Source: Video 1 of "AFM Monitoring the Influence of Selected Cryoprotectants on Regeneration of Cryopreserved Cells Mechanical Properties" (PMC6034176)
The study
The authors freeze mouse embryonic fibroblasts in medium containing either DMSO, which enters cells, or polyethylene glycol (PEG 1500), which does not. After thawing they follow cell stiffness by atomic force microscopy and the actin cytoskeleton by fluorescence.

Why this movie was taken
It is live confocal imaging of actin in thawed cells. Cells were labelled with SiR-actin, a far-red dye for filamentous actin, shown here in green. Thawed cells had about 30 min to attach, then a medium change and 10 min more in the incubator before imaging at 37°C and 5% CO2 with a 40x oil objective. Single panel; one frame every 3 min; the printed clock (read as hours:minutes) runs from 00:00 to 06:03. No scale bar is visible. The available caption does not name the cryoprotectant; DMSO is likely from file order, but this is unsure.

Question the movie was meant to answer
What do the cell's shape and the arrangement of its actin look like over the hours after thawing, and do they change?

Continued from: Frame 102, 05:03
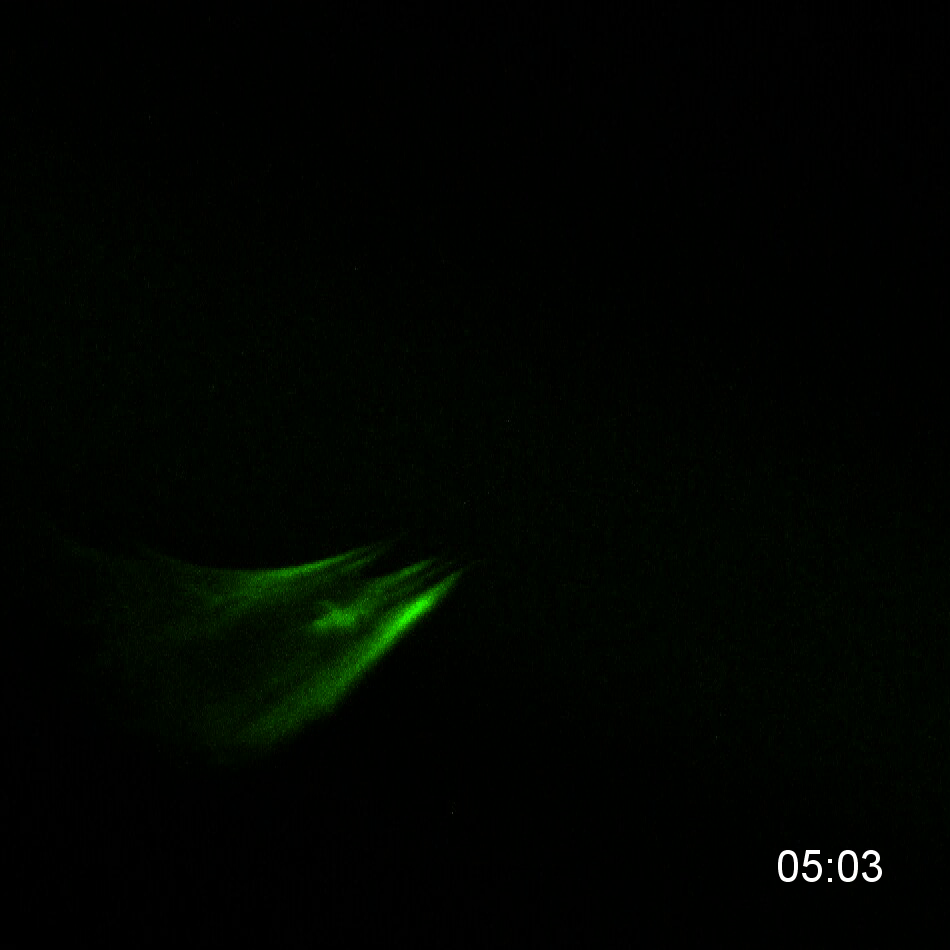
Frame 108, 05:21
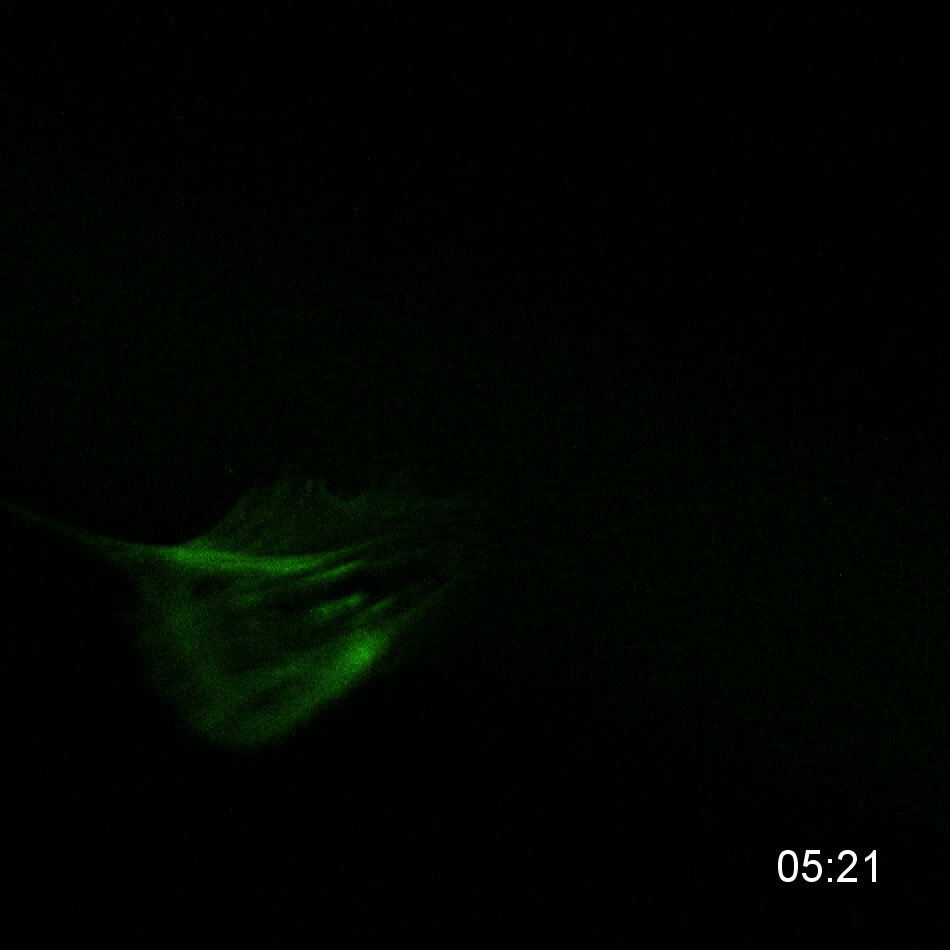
The fibroblast stops its forward run and redirects protrusion from the front to its upper flank. The rear keeps sliding forward until about 05:12, while the lower-flank bundle shortens into a blunt, bright mass, as expected when a contractile bundle loses its rear anchor and myosin compacts it. The rear then nearly halts.

Meanwhile the fan's upper horn grows into a long, thin process that leaves the field. After 05:12 the fan's dim margin draws inward and becomes a more defined edge, so the migration noted at 05:03 was brief. The brightest part of the upper bundle moves to the horn's base, suggesting that this process now carries load, though adhesions are unlabelled.

Faint actin appears beyond that bundle at 05:12 and becomes a ragged, finely ribbed sheet by 05:21, probably a branched-actin lamella. It also reaches back beyond the compacted rear. Because it emerges as rear retraction slows, actin or membrane freed by retraction may feed it. The central patch splits into parallel streaks, perhaps as tension is reapplied.

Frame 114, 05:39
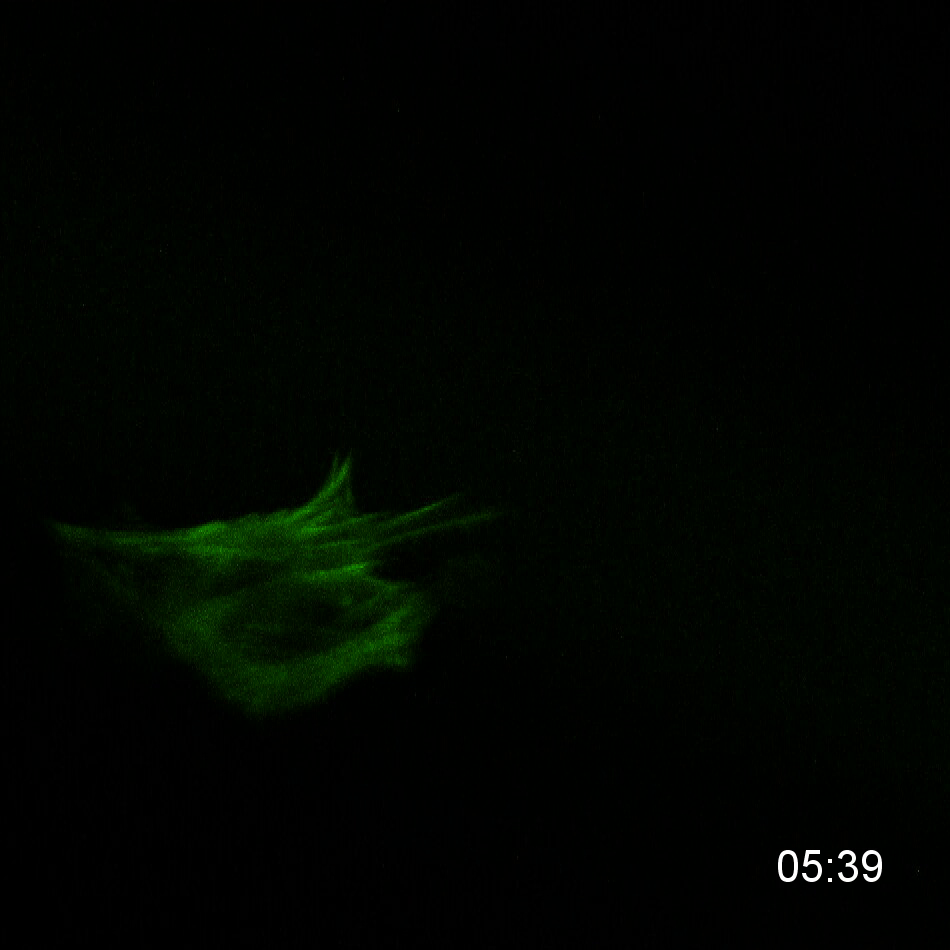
The fibroblast trades its broad upper lamella for a few narrow, bundled processes, and the horn begins to give way. The sheet stops spreading by 05:24, when its margin is already serrated, then draws back and brightens as its fine ribs condense. A thin spike appears there at 05:27. Its tip then creeps inward only slightly while its base fills with converging fibres, consistent with an attachment under myosin pull. Two long processes also sharpen toward the former rear, one by 05:30 and the other by 05:33.

The horn's tip is back in the field by 05:33 and shortens further, while the thick bundle at its base loosens into several fibres. The 05:21 note therefore overrated this process as an anchor; load is probably shifting to the new ones. The compacted rear mass disperses, and the faint sheet beyond it, clearest at 05:24, condenses into a ragged edge, so that protrusion is brief.

By 05:39 very faint actin appears both beyond the former rear and below the horn, probably the start of new lamellae at both ends. The central streaks brighten into foci by 05:27; later the lower ones fade and the upper one lengthens along a deepening notch. The probable nuclear oval clears, perhaps as bundles across it disassemble or leave focus.

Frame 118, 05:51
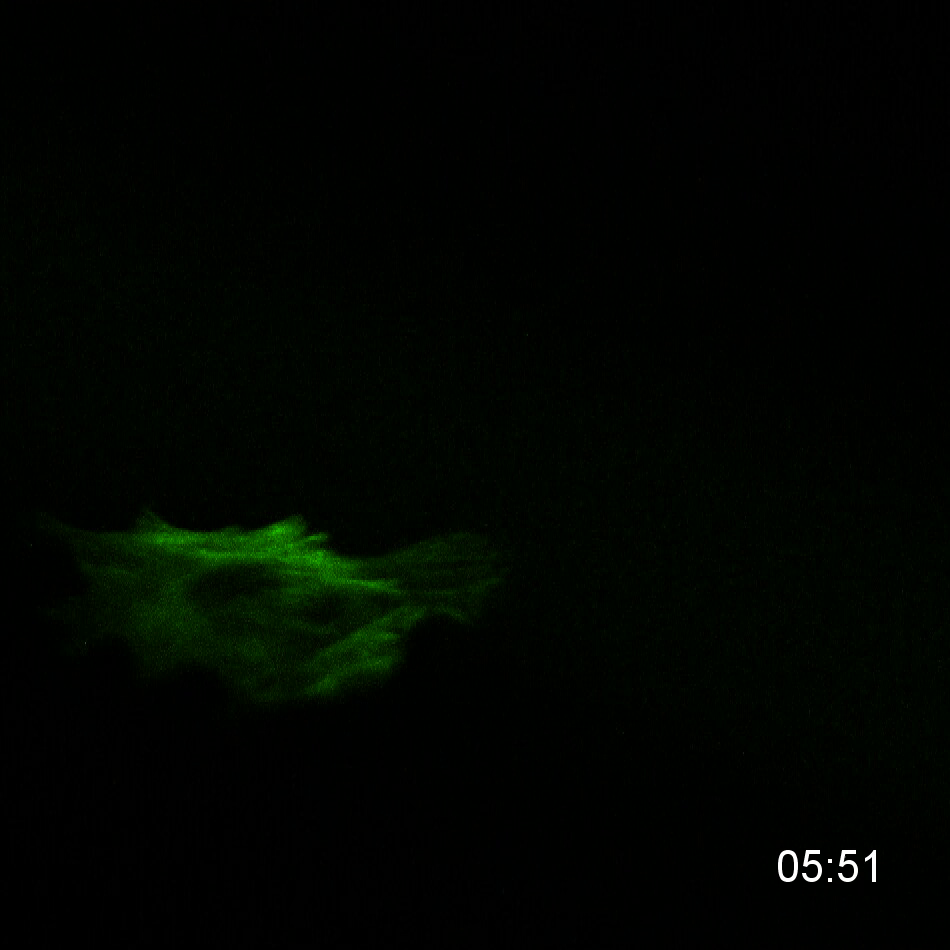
The fibroblast gives up its narrow upper processes and spreads thin lamellae at both ends, reopening protrusion toward its former rear. The bundled spike shortens steadily into a blunt, bright stub, and the two long processes withdraw quickly between 05:42 and 05:48. The new load-bearing anchors proposed at 05:39 were therefore short-lived. Myosin probably pulled their bundles inward as adhesions slipped, compacting actin into the bright upper edge, though neither is labelled.

The haze beyond the former rear, just visible at 05:39, becomes a wide fan by 05:45. It starts while both long processes are still extended, so their withdrawal was not needed to start it. By 05:51 the fan has fine ribs, and bundles from the upper edge run toward its base across the former notch, suggesting early traction there. At the opposite end, faint actin grows over the same minutes into a ragged margin below the dim horn. Two opposed protrusions mean the cell has not yet chosen a direction, even almost six hours on.

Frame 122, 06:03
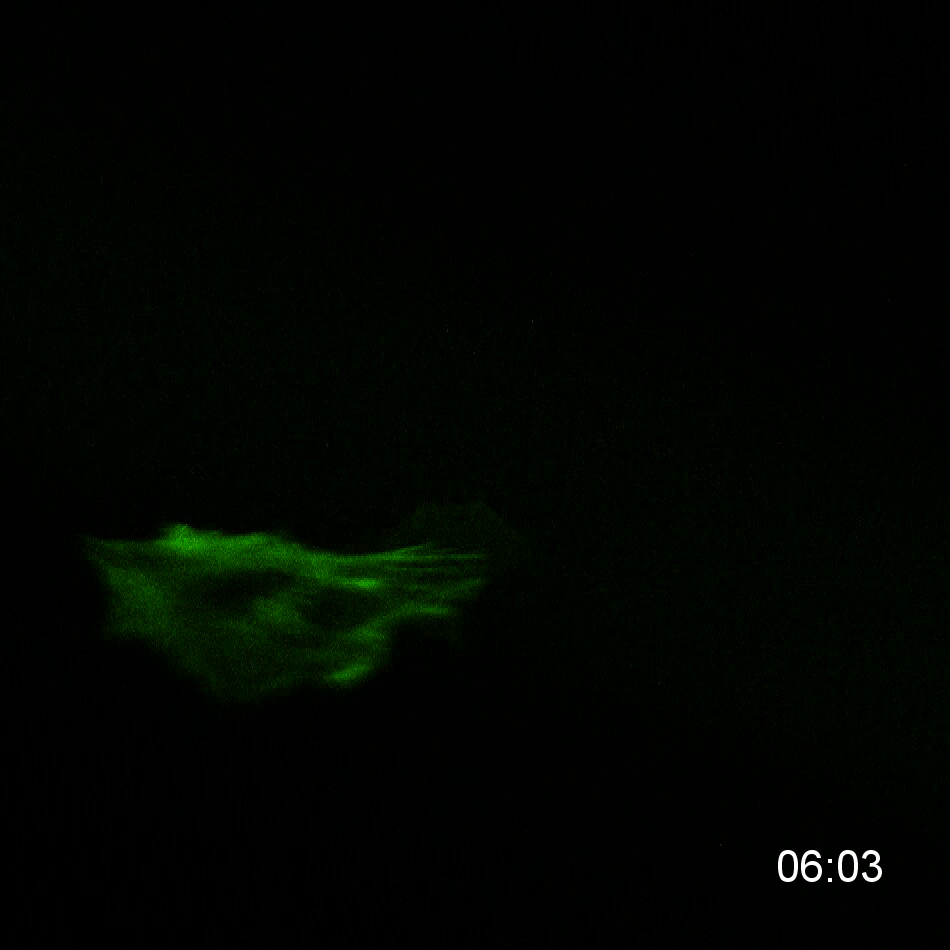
The fibroblast begins to resolve its two-ended standoff in favour of its former rear, so the direction left open at 05:51 now leans toward reversal. The horn shortens steadily, and the ragged margin below it draws in to a concave edge. At the other end, the fan's diffuse actin sharpens into parallel bundles while its tip slips back only slightly, consistent with growing traction. A new, very faint lamella appears beyond these bundles at 06:03, too late to show whether it lasts. A lower-flank protrusion, clearest at 05:57, has largely withdrawn.

The upper edge smooths as its stub flattens and actin gathers at the corner near the horn, which moves toward the fan. Lower bundles shorten into bright foci, probably through myosin compaction, although a focal shift could contribute.

Over six hours, this thawed cell keeps abundant filaments and repeatedly rebuilds them without reaching a stable shape. Without an unfrozen control, freezing cannot be blamed for that instability.

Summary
Fibroblast shape depends on branched actin pushing the edge outward, while myosin-loaded bundles pull between adhesions; a protrusion persists only if its attachment bears that pull. This is general knowledge, since only actin filaments are labelled here. At 00:00 the thawed cell is compact, with a thick peripheral actin band, bundles across the probable nuclear region and one process. That process is lost abruptly by 00:06. The cell then forms brief corners, contracts by 02:00, and re-anchors at two ends by 02:21. Its first broad lamella appears at 02:57–03:03, about three hours in, but by 03:27 polarity has reversed: the former rear carries the fan. The cell elongates into a spindle by 03:39, and by 04:06 nearly all its bundles run pole to pole. One pole slips from about 04:30, the other fans out from 04:42, and the cell migrates for about half an hour, until about 05:12. Protrusion then shifts to the upper flank, and from 05:39 to both ends, leaning toward the former rear by 06:03. Most anchors fail within an hour, probably because adhesions slip under load.

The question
The movie answers the descriptive question clearly for this one cell: both shape and actin arrangement change substantially. The cell goes from compact with a peripheral band (00:00), to bipolar with edge bundles (02:21), to a spindle with bundles linking its poles (03:39), to a fan with a bundled rear (04:51), to a broad, irregular cell with patchy central actin and parallel bundles at one end (06:03). Filaments remain abundant throughout, and no stable form is reached.

It only partly addresses recovery. Total SiR-actin signal rises about 2.5-fold in the first two hours, but continuing dye uptake or flattening could explain this as well as new filaments. In the paper's second movie, another cell stays round until at least 01:12, is seen well spread when focus returns at 01:30, and then keeps a broad, bundled shape; one cell each, with no unfrozen control and uncertain cryoprotectants, cannot separate freezing damage, repair and ordinary cell-to-cell variation. Stiffness is not measured.

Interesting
1. New fans begin after the other end has started to slip but before it fully lets go (02:57, 04:42, 05:39). Gradual loss of rear grip may favour front assembly, with final release following; in Dictyostelium, either end can start migration, depending on the cue (PMC5863766). Confidence is low: the order of slow slipping, fan and release is visible, but its cause is not. Test with faster imaging of adhesion and Rac reporters, local Rac photoactivation and local rear detachment.

2. Bundles shorten into bright foci, some of which move with the rear or later resolve into streaks (03:12, 04:57, 05:21). These may be myosin-compacted nodes that recycle actin. Confidence is low to moderate, because vesicle-associated actin or focal shifts could look similar, and SiR-actin can itself condense F-actin into bright aggregates over six hours in HeLa cells (PMC12684325). Test with z-stacks, myosin and membrane markers, blebbistatin and another actin label.

3. Broad, thin lamellae appear only after about three hours of small corners, spikes and narrow fringes. Adhesion or Rac–Arp2/3 activity may mature late. The delay is clear in this cell, but the second movie's cell is already widely spread by 01:30, so it is not general. SiR-actin slows HeLa cell migration (PMC12684325), so the dye could also contribute. Test with many thawed and unfrozen cells, adhesion markers and a lower dye dose.

